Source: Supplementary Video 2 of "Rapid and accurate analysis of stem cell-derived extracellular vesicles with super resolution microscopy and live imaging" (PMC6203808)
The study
The authors collect extracellular vesicles (EVs) released by cultured mouse mesenchymal stem cells (MSCs, D1 line), label them with a lipophilic dye, measure them with d-STORM super-resolution microscopy and other methods, and then add them to live cells.

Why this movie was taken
To examine labelled EVs together with live recipient cells. The recipients are primary neural stem cells (NSCs) from adult mouse lateral ventricle tissue, stained with DiO (green), a dye that labels the cells' own lipid structures. The added MSC-derived EVs carry DiD (shown in magenta). Nuclei are stained with Hoechst (blue). It is a single-panel, three-colour wide-field fluorescence recording, 63x water objective; samples were imaged within 30 min of incubation. The methods give 40 ms exposure and 25 frames per second, but no clock is printed, and whether the file plays in real time is not certain. Scale bar 10 µm.

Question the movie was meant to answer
Where is the EV dye signal relative to the NSCs, and how do the magenta and green signals behave over time?

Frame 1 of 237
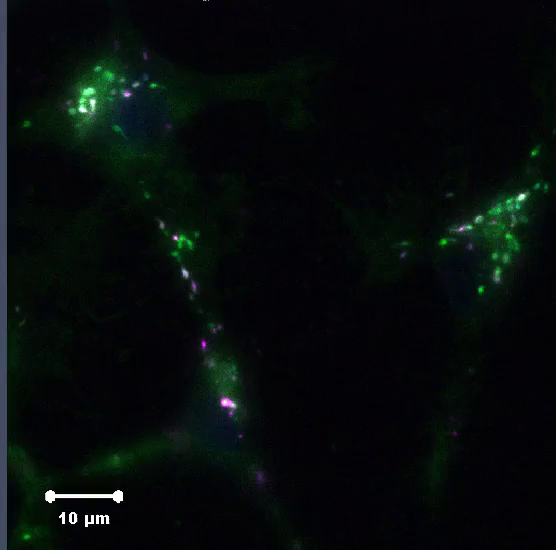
These adult neural stem cells are taking part in a test of vesicle-mediated communication: mesenchymal stem cells shed lipid-bound EVs carrying proteins and RNA, and a recipient can bind them, fuse with them or engulf them. In other cell types, engulfed EVs mostly enter endosomes, which motors carry along microtubules toward the lysosome-rich region beside the nucleus. DiD follows the added EV lipid, DiO the recipient's own membranes and Hoechst the nuclei, so the movie can ask whether EV dye stays separate from, or travels with, the cells' membrane compartments.

Already, most DiD spots lie on or in the cells, with few in the space between. The NSCs' DiO is concentrated in puncta gathered to one side of each faint nucleus, as expected if the dye has been internalised into endosomes and lysosomes. Some puncta carry both dyes, while others carry mainly one. DiD spots also line the slender process between the upper and lower left cells, and the brightest cluster sits beside the lower cell's nucleus, probably several EVs gathered together or a dye aggregate. Shared signal suggests EV dye in recipient compartments, but wide-field overlap cannot exclude surface-bound EVs or dye exchange, and one frame cannot show transport.

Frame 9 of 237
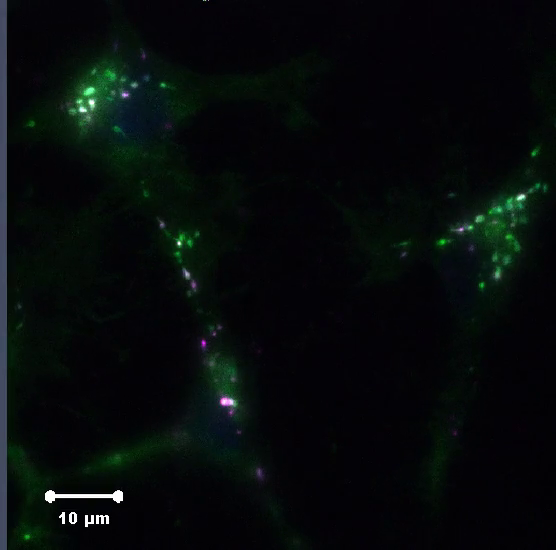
The NSCs are already moving some of their membrane compartments while most stay where they were. In the upper-left cell, a DiO-rich punctum slides steadily along the nuclear edge, away from the main cluster, covering roughly 1.5 µm. A smaller shift brings the outlying punctum at that cell's far side slightly nearer the body. Progressive movement of one vesicle past nearly stationary neighbours fits motor-driven transport on microtubules better than whole-cell drift, but microtubules are unlabelled and the uncertain clock prevents a reliable speed.

In the process between the two left cells, a DiD-rich spot shifts about 1 µm into the adjoining DiO puncta, where the signals now overlap. An EV-bearing endosome may have met a DiO-filled compartment, but wide-field projection cannot distinguish fusion, docking or passing at another depth. The brightest DiD cluster stays beside its nucleus, so EV dye is not uniformly mobile.

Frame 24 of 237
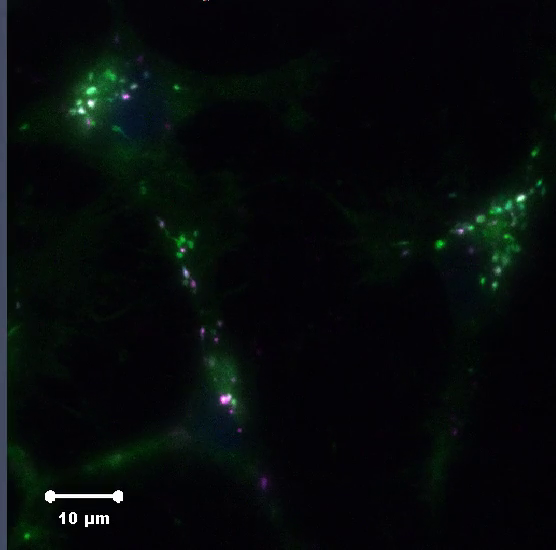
The NSCs are now carrying EV dye, not just their own DiO, along their processes. In the lower-left cell, one DiD spot advances about 1.5-2 µm toward the upper cell, while another moves more than 1 µm down the opposite process. Both go away from the nucleus in small, successive steps, so flow or drift of the whole cell is unlikely. Outward-directed motors, probably kinesins, could be moving endosomes that contain EV dye, although an EV riding on the surface remains possible.

In the upper-left cell, a DiO punctum travels about 2 µm away from the perinuclear cluster. The outlying punctum that had edged inward now moves outward, as in the back-and-forth transport typical of endosomes elsewhere.

In the process between the cells, the DiD that had overlapped DiO is again a distinct spot between DiO puncta, which favours docking or passing over stable fusion. The large DiD cluster only rearranges slightly beside its nucleus.

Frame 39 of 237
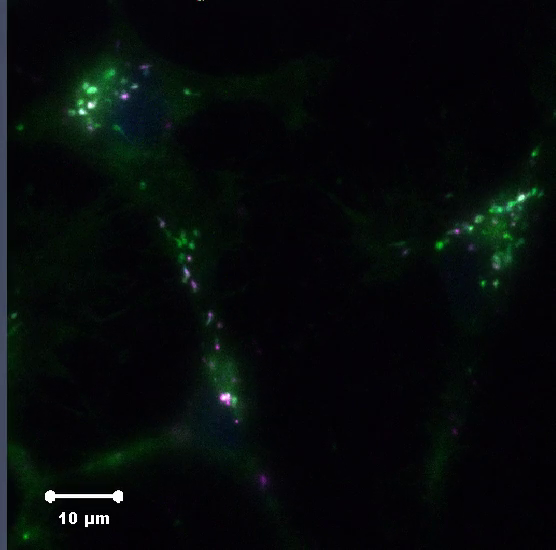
EV dye is now moving both ways within the lower-left NSC, as in the bidirectional endosome transport known from other cells. In the process toward the upper cell, one DiD spot advances about 2.5 µm outward while a close neighbour creeps about 1 µm back toward the nucleus. Flow or cell movement would carry both the same way, so each is probably on its own track or governed by its own balance of kinesin and dynein. At the nucleus, a small DiD spot first moves about 1 µm away from the bright cluster, then reverses and becomes indistinguishable from it; a second spot also approaches. The cluster may thus grow by gathering EV-carrying compartments, although wide-field images cannot show fusion.

Farther up the process, the DiD spot that had overlapped DiO leaves those puncta by over 1 µm with its dye still distinct, strengthening the case for passing or transient docking. In the upper-left cell, the DiO punctum continues about 1.5 µm outward into a process.

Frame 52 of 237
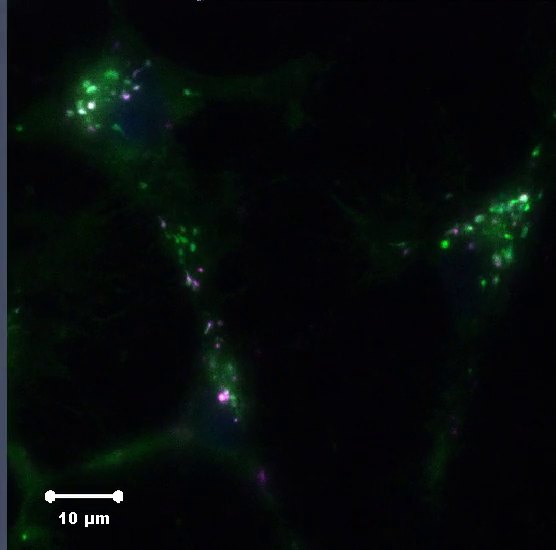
Inward transport is now prominent in the right-hand NSC. A DiO-rich punctum travels from the outer side of the bright dual-dye punctum, at the base of the process, round its edge and back toward the cell body, covering about 2-2.5 µm. The bright punctum barely moves and keeps its dyes, so this is a compartment passing a stationary neighbour, with no sign of fusion. On the cell's other side, a DiO punctum also shifts almost 1 µm toward the main cluster. Such moves would fit dynein pulling endosomes inward.

EV dye moves as far between the left cells. The DiD spot that left the DiO puncta slides another 2.3 µm toward the lower cell's nucleus and draws alongside the dual-dye group, still a distinct spot. Nearer that nucleus, several DiD spots edge about 1 µm or more the same way, and the spot in the opposite process, which had gone outward, also retreats slightly. These moves converge from both sides, so whole-cell drift cannot explain them. The brightest DiD cluster stays put, and the upper-left cell's outward-moving DiO punctum has paused, as in stop-and-go transport.

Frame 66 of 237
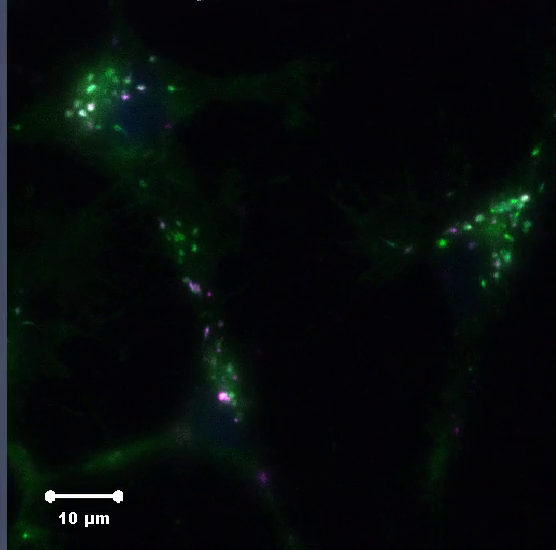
The NSCs now show the longest run of EV dye so far. In the process between the two left cells, a DiD spot, probably the one that earlier left the DiO puncta, slides steadily about 3.5-4 µm toward the lower cell's nucleus. It passes a brighter DiD-rich group, which only compacts and shifts about 1 µm, and keeps its dye separate. Two spots further along also move roughly 1 µm toward that nucleus while a close neighbour stays put, so selective motor-driven transport fits better than bulk flow. Whether this is dynein or kinesin is unclear, because one cannot tell which cell owns this stretch of process.

In the upper-left cell, the DiO punctum that had paused in the process reverses and returns about 2 µm, quickly at first and then haltingly, as when opposing motors trade control.

At 25 frames per second the DiD run would exceed 6 µm/s, faster than usual for endosomes, so playback is probably accelerated.

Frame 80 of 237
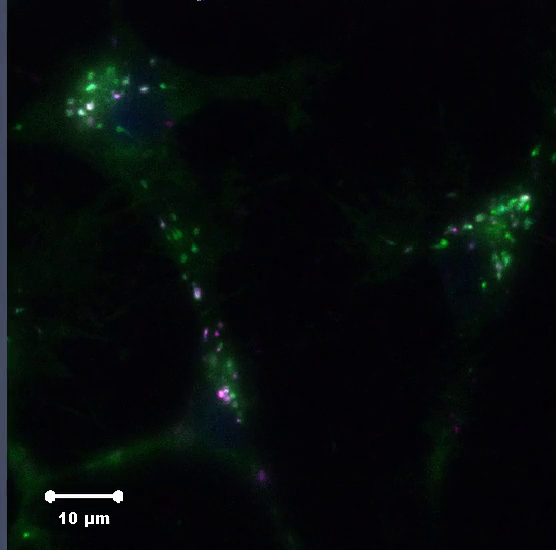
The NSCs keep one EV-dye carrier on a long, directed run while its neighbours barely move. The DiD spot that had passed the brighter group advances almost 6 µm toward the lower cell's nucleus, then slows as it comes among the slow DiD spots at the base of the process. It can be followed back to frame 1, a total of about 15 µm with no backward step: about 0.1 µm per frame while it threaded the DiO puncta, then 0.3-0.5 µm per frame. Sustained motor transport explains this far better than diffusion. In endothelial cells, tracked EVs also creep first and then run toward the nucleus, the fast stage depending on microtubules (PMC9982592).

The bright dual-dye group behind it stretches apart: its DiD-rich part moves about 1 µm the same way while a DiO-rich punctum stays behind. At least two compartments had therefore been loosely associated, or a shared one has divided.

In the upper-left cell, a DiD spot over the nucleus and the returning DiO punctum each creep about 1 µm toward the main perinuclear cluster, as dynein would draw them. The lower cell's brightest DiD cluster loosens into several spots, favouring grouped compartments over one solid dye aggregate.

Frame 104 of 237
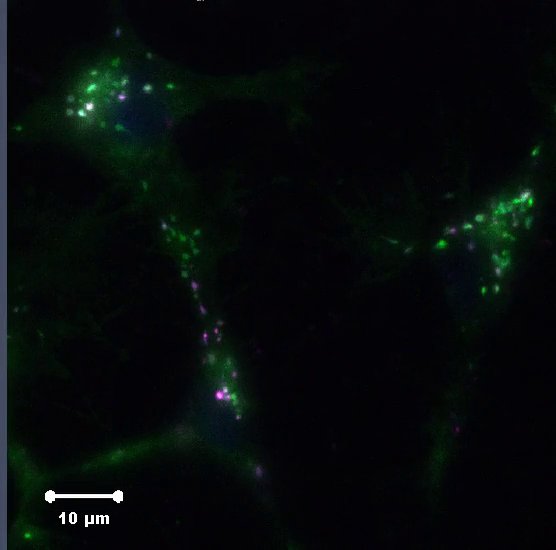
The right-hand NSC now sends out a compartment carrying both dyes. A punctum at the nuclear side of its membrane cluster stays put for about half the interval, then moves roughly 2 µm away in successive steps and stops near a DiO punctum that had crept less than 1 µm the same way. Both dyes travel with it, so EV dye and recipient lipid probably share one endosome here rather than overlapping by chance, although two tethered vesicles would look alike. The late start fits a docked cargo being picked up by a motor.

In the process between the left cells, the dual-dye group comes apart three ways: one DiD-bearing part moves about 2.5 µm toward the lower nucleus, another stays back, about 1 µm toward the upper cell, and from about frame 96 a faint DiD spot leaves the group's far end and runs almost 3 µm toward the upper cell. EV dye was therefore spread over several separable compartments, or divided between them by fission, and the pieces moved in opposite directions.

The upper-left cell moves a DiD spot about 1.5 µm outward into its thin upper process. The lower cell's brightest cluster only rearranges.

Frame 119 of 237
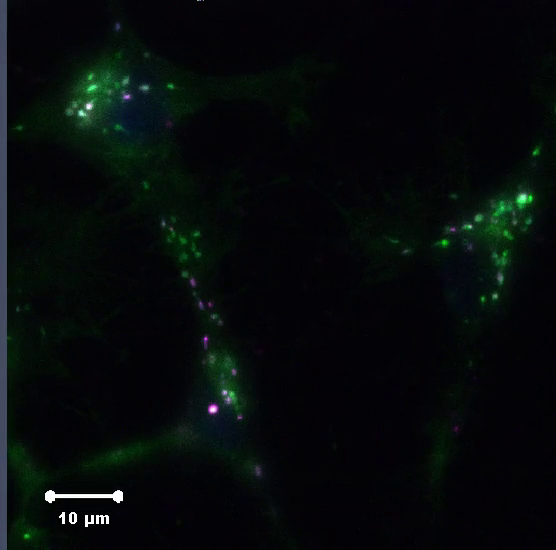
The lower-left NSC now releases its brightest DiD carrier from the perinuclear cluster. Already easing away at the start, the carrier moves about 2.3 µm in small, steady steps until it overlies the nucleus, leaving its smaller dual-dye neighbours behind. It travels as one round, intense spot, so the cluster was separable bodies held together; this one is probably a large endosome packed with EV dye or a mobile dye aggregate. Motor transport after undocking is plausible, but wide-field projection cannot tell whether it lies above, below or on the cell's surface.

In the process, three DiD-bearing spots run away from that nucleus. The faint one that left the dual-dye group goes farthest, about 6 µm, past the DiO puncta to the upper cell's end of the process. Two others run about 3-4 µm, fast at first and then slowing; one is probably the earlier nucleus-bound carrier, now reversed, and ends near another DiD spot, while the other also shows DiO. This is opposite to the earlier runs in the same stretch, supporting bidirectional, cargo-specific transport.

The right-hand NSC's dual-dye punctum and its DiO neighbour continue about 1 µm further along the nucleus.

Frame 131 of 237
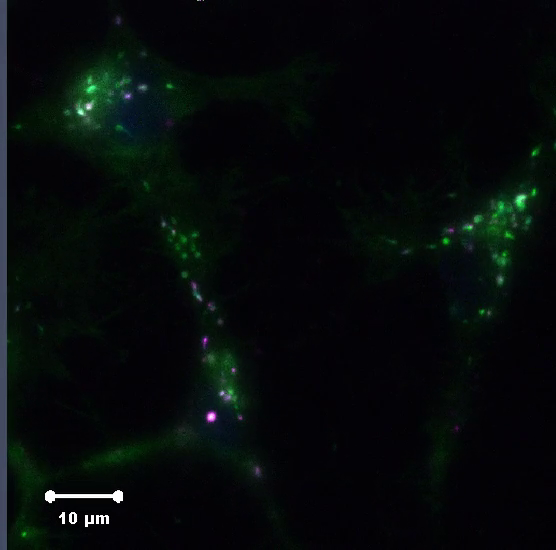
The NSCs are now separating some compartments and bringing others together. In the right-hand cell, a DiO punctum that sat against the bright dual-dye punctum moves roughly 1-1.5 µm outward into the process. The dual-dye body stays near its place, so this looks like undocking, though fission of a shared compartment would look similar. Along the same nucleus, the travelling dual-dye punctum covers another 2.5 µm or so and its DiO neighbour almost 2 µm, ending side by side. Their closing gap suggests separate carriers on a shared route, not a rigid pair.

In the process between the left cells, a DiD part of the former group backs about 1 µm toward the upper cell and, by about frame 122, meets a small DiO punctum. They then look like one elongated body whose DiO brightens, so EV dye and recipient lipid may now share a compartment, although tight docking would look alike. Lower down, a dual-dye spot moves about 1.2 µm until it touches a DiD spot. The faint DiD spot reaches a stationary dual-dye punctum at the upper end, pauses and turns back.

The brightest DiD carrier advances only about 1 µm over the nucleus, then slows.

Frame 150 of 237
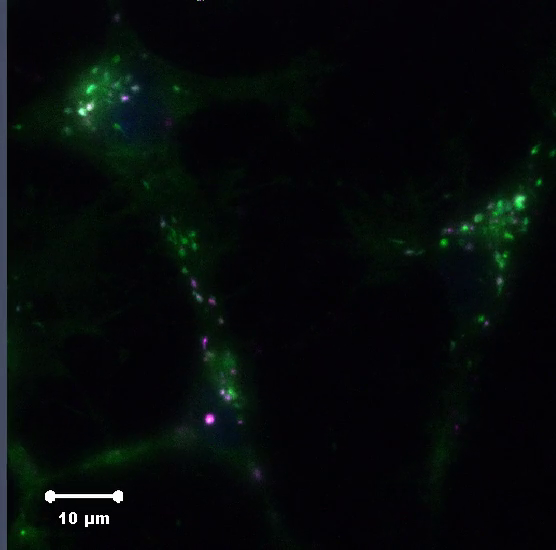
The right-hand NSC is now sending membrane compartments outward along three routes while its main cluster stays in place. A faint DiO punctum leaves the far end of the nucleus and travels roughly 3.5 µm into the lower process, mostly in the second half of the interval. In the opposite process, the DiO punctum that undocked earlier moves another 1.5 µm outward. At the side process, a third sits still, then runs about 1.5 µm and closes on a spot that carries some DiD. Different directions and start times fit individual motor engagement, not cell drift.

The paired carriers beside the nucleus advance 1-1.5 µm together, with the DiD-bearing one edging ahead; their dyes remain distinct, so contact has not visibly led to fusion. Nearby, a dual-dye punctum gains a short DiO-rich tail late on, possibly a sorting tubule or just a vesicle emerging alongside.

The left cells are quieter but still carry EV dye. In the upper-left cell, a dual-dye punctum over the nucleus returns about 1.5 µm toward the main cluster and nears a DiD-rich neighbour. Between the cells, the faint DiD spot continues about 2.7 µm back toward the lower nucleus. The brightest DiD carrier has almost stalled.

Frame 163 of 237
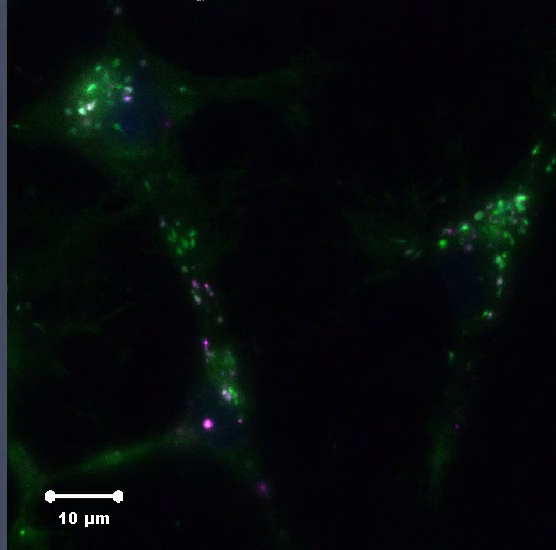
The lower-left NSC is now dividing one patch of EV dye between carriers. In the process between the left cells, a DiD spot lengthens early, then resolves into two: the leading part moves roughly 2 µm toward the upper cell and the trailing part about 1 µm. Tension from motors could have split one endosome, but two EV-carrying vesicles drawn apart would look the same. The faint DiD spot meanwhile runs about 3 µm the other way, almost back to where it set out, so opposite traffic shares this stretch. In the opposite process, a blurred DiD spot moves steadily about 2 µm outward. The brightest carrier creeps less than 1 µm over the nucleus.

In the upper-left NSC, the returning dual-dye punctum comes to rest against the DiD-rich spot, both still resolvable, which is docking rather than visible fusion.

In the right-hand NSC, the paired carriers beside the nucleus reverse, moving about 1 µm back toward the main cluster before stopping. Their signals now largely overlap, though fusion remains unresolved. Nearby, a DiO punctum continues nearly 2 µm away from that cluster, so the reversal is cargo-specific. In the opposite process, the undocked DiO punctum runs 2-2.5 µm further outward.

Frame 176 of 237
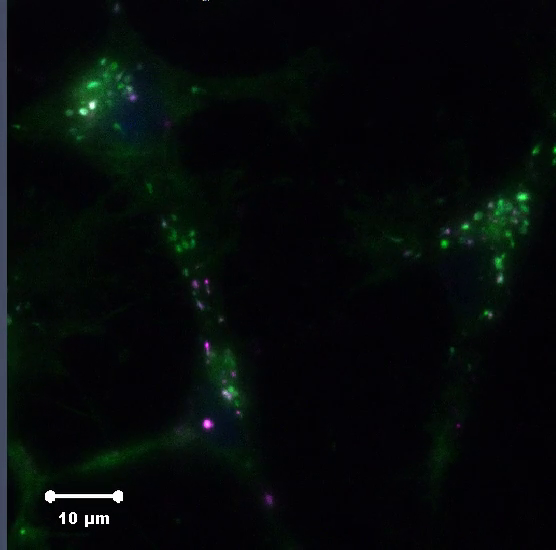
The NSCs keep a few EV-dye and DiO carriers moving while most compartments rest. In the lower-left cell's process pointing away from its neighbour, the DiD spot continues about 2 µm outward in small, even steps. Its repeated progress fits processive transport, probably kinesin-driven, although an EV on the cell surface cannot be excluded. Near that nucleus, a small DiD spot instead moves about 1.5 µm back toward the perinuclear cluster, while the brightest carrier has stalled completely.

In the upper-left cell, a DiO punctum travels roughly 2 µm outward along the side process, and in the right-hand cell another moves a similar distance outward, reaching the edge of view.

The right-hand cell's paired carriers stay in place, but their DiO-rich and dual-dye parts can again be told apart, which argues against complete fusion. Nearby, the DiO-rich tail below the dual-dye punctum shortens late on, as a retracting tubule or an adjacent vesicle moving back would do; no carrier visibly separates from it.

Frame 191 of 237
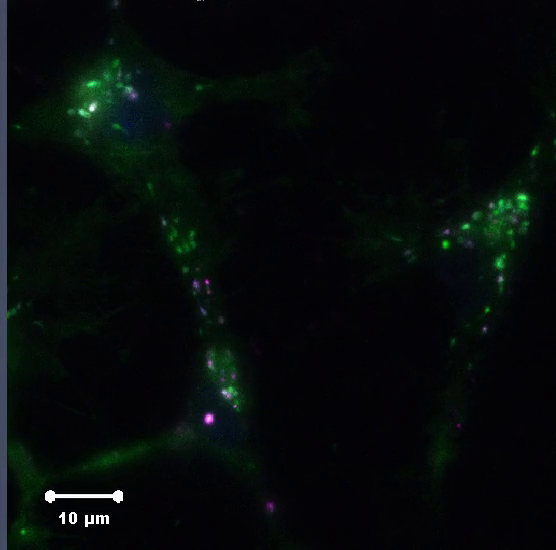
The right-hand NSC now pulls its paired carriers apart. The DiD-bearing one moves roughly 2 µm along the nucleus, away from the main cluster, while its DiO partner edges less than 1 µm the other way. Each keeps its dye, so they were probably docked or passing rather than fused. A further DiO punctum in the lower process returns just over 1 µm toward the nucleus.

The upper-left NSC exports a new carrier: a DiO-rich punctum with faint DiD leaves the perinuclear cluster and moves about 3 µm into the thin upper process, the longest run of this interval. It follows the route of the DiD spot that went up earlier, as cargoes sharing one track would.

In the lower-left NSC, a DiD spot at the base of the process moves about 2.5 µm toward the nucleus, slowly and then faster, as would fit dynein taking over one cargo. It passes a DiO-bearing neighbour that hardly moves. The DiD spot in the opposite process continues over 1 µm outward.

The brightest DiD carrier rests, then shifts about 0.7 µm back toward the cluster it left. Its stall was therefore a pause, though so short a move could also be cytoplasmic jostling.

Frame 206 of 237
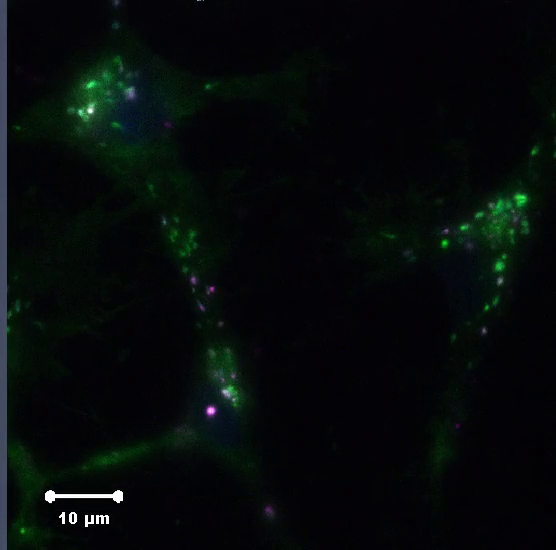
The lower-left NSC is now drawing EV dye back toward its perinuclear compartments. The brightest DiD carrier covers another 1 µm or so toward the cluster it left, fastest early on, so its earlier small shift was probably the start of a real return rather than jostling. The DiD spot at the base of the process continues about 1.5 µm inward until it is hard to separate from neighbouring spots. Dynein could drive both, though fusion is unresolved.

Farther up the process, one DiD spot moves about 1 µm toward that nucleus while its neighbour creeps less than 1 µm the other way, and a faint DiD spot sets off about 2.4 µm toward the upper cell, again ruling out bulk flow.

In the right-hand NSC, a DiO punctum now lies clear of the dual-dye punctum, roughly 1.5 µm beyond its earlier tail. This favours carrier release or departure of an adjacent vesicle; the EV dye stays behind.

The upper-left NSC still exports cargo: a faint punctum moves about 2 µm up its thin process, and the side-process DiO punctum just over 1 µm outward.

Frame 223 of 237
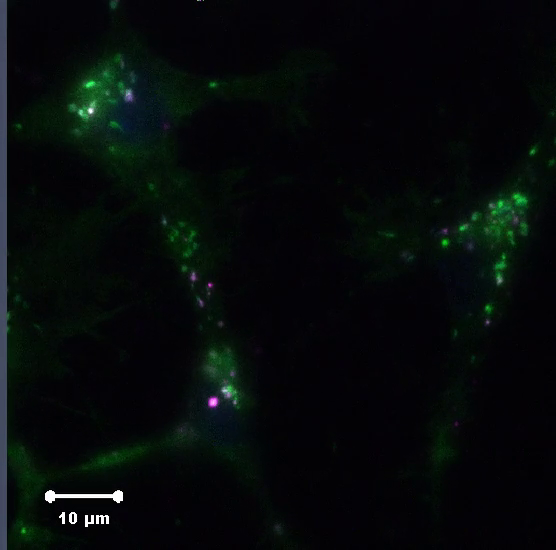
The lower-left NSC is now sending EV dye in opposite directions on its two sides. The brightest DiD carrier, nearly still at first, moves about another 1.3 µm back toward the perinuclear cluster without yet reaching it. This supports a real return, probably dynein-driven. The spot in the opposite process instead runs about 3 µm outward, its fastest stretch lately, while its DiD signal fades; sinking out of focus is likelier than dye loss.

In the right-hand NSC, the dual-dye carrier that had separated from its DiO partner reverses and moves roughly 1.4 µm back along the nucleus. DiO puncta ahead of it gather into one compact spot, and the gap narrows to about 2 µm. Repeated approach and separation favours carriers shuttling on a shared route over stable fusion.

The upper-left NSC carries its faint punctum about 3 µm farther up the thin process. Between the left cells, the faint DiD spot continues about 2.3 µm toward the upper cell, while the brighter DiD spots edge only about 0.5 µm the same way, so this is again one carrier moving among resting ones.

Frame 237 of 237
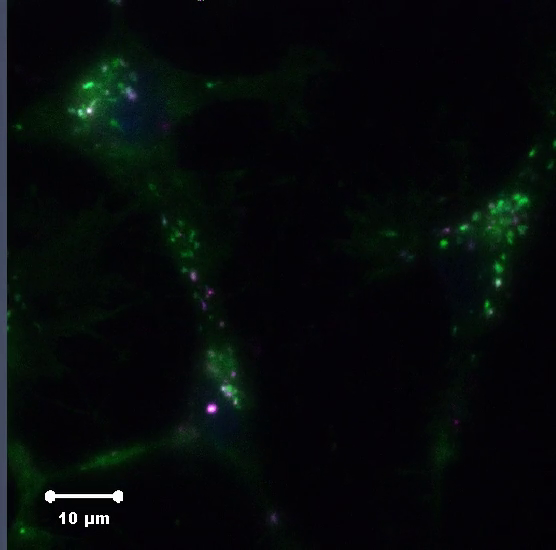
The lower-left NSC reverses its two most conspicuous EV-dye carriers, so neither stays committed to one direction. The brightest DiD carrier moves steadily about 1 µm back over the nucleus, away from the perinuclear cluster, ending a return that had covered about 3 µm almost in a straight line. So straight a run and so clean a turn fit a switch between opposing motors better than jostling; in reconstituted vesicles, dynein and kinesin together are enough to produce runs, pauses and reversals (PMC10662051). In the opposite process, the DiD spot turns and moves about 1.5-2 µm toward the nucleus; its DiD signal looks clearer again, which favours focus over dye loss as the cause of its fading.

In the process between the cells, a DiD spot moves about 1 µm toward the lower nucleus, closing on its neighbour. In the right-hand NSC, the dual-dye carrier continues 1.4 µm back until it touches its DiO partner, a renewed contact rather than proof of fusion.

Overall, EV dye is mostly cell-associated, partly shares DiO compartments and moves intermittently both ways, probably in endosomes, though surface EVs and dye transfer remain possible.

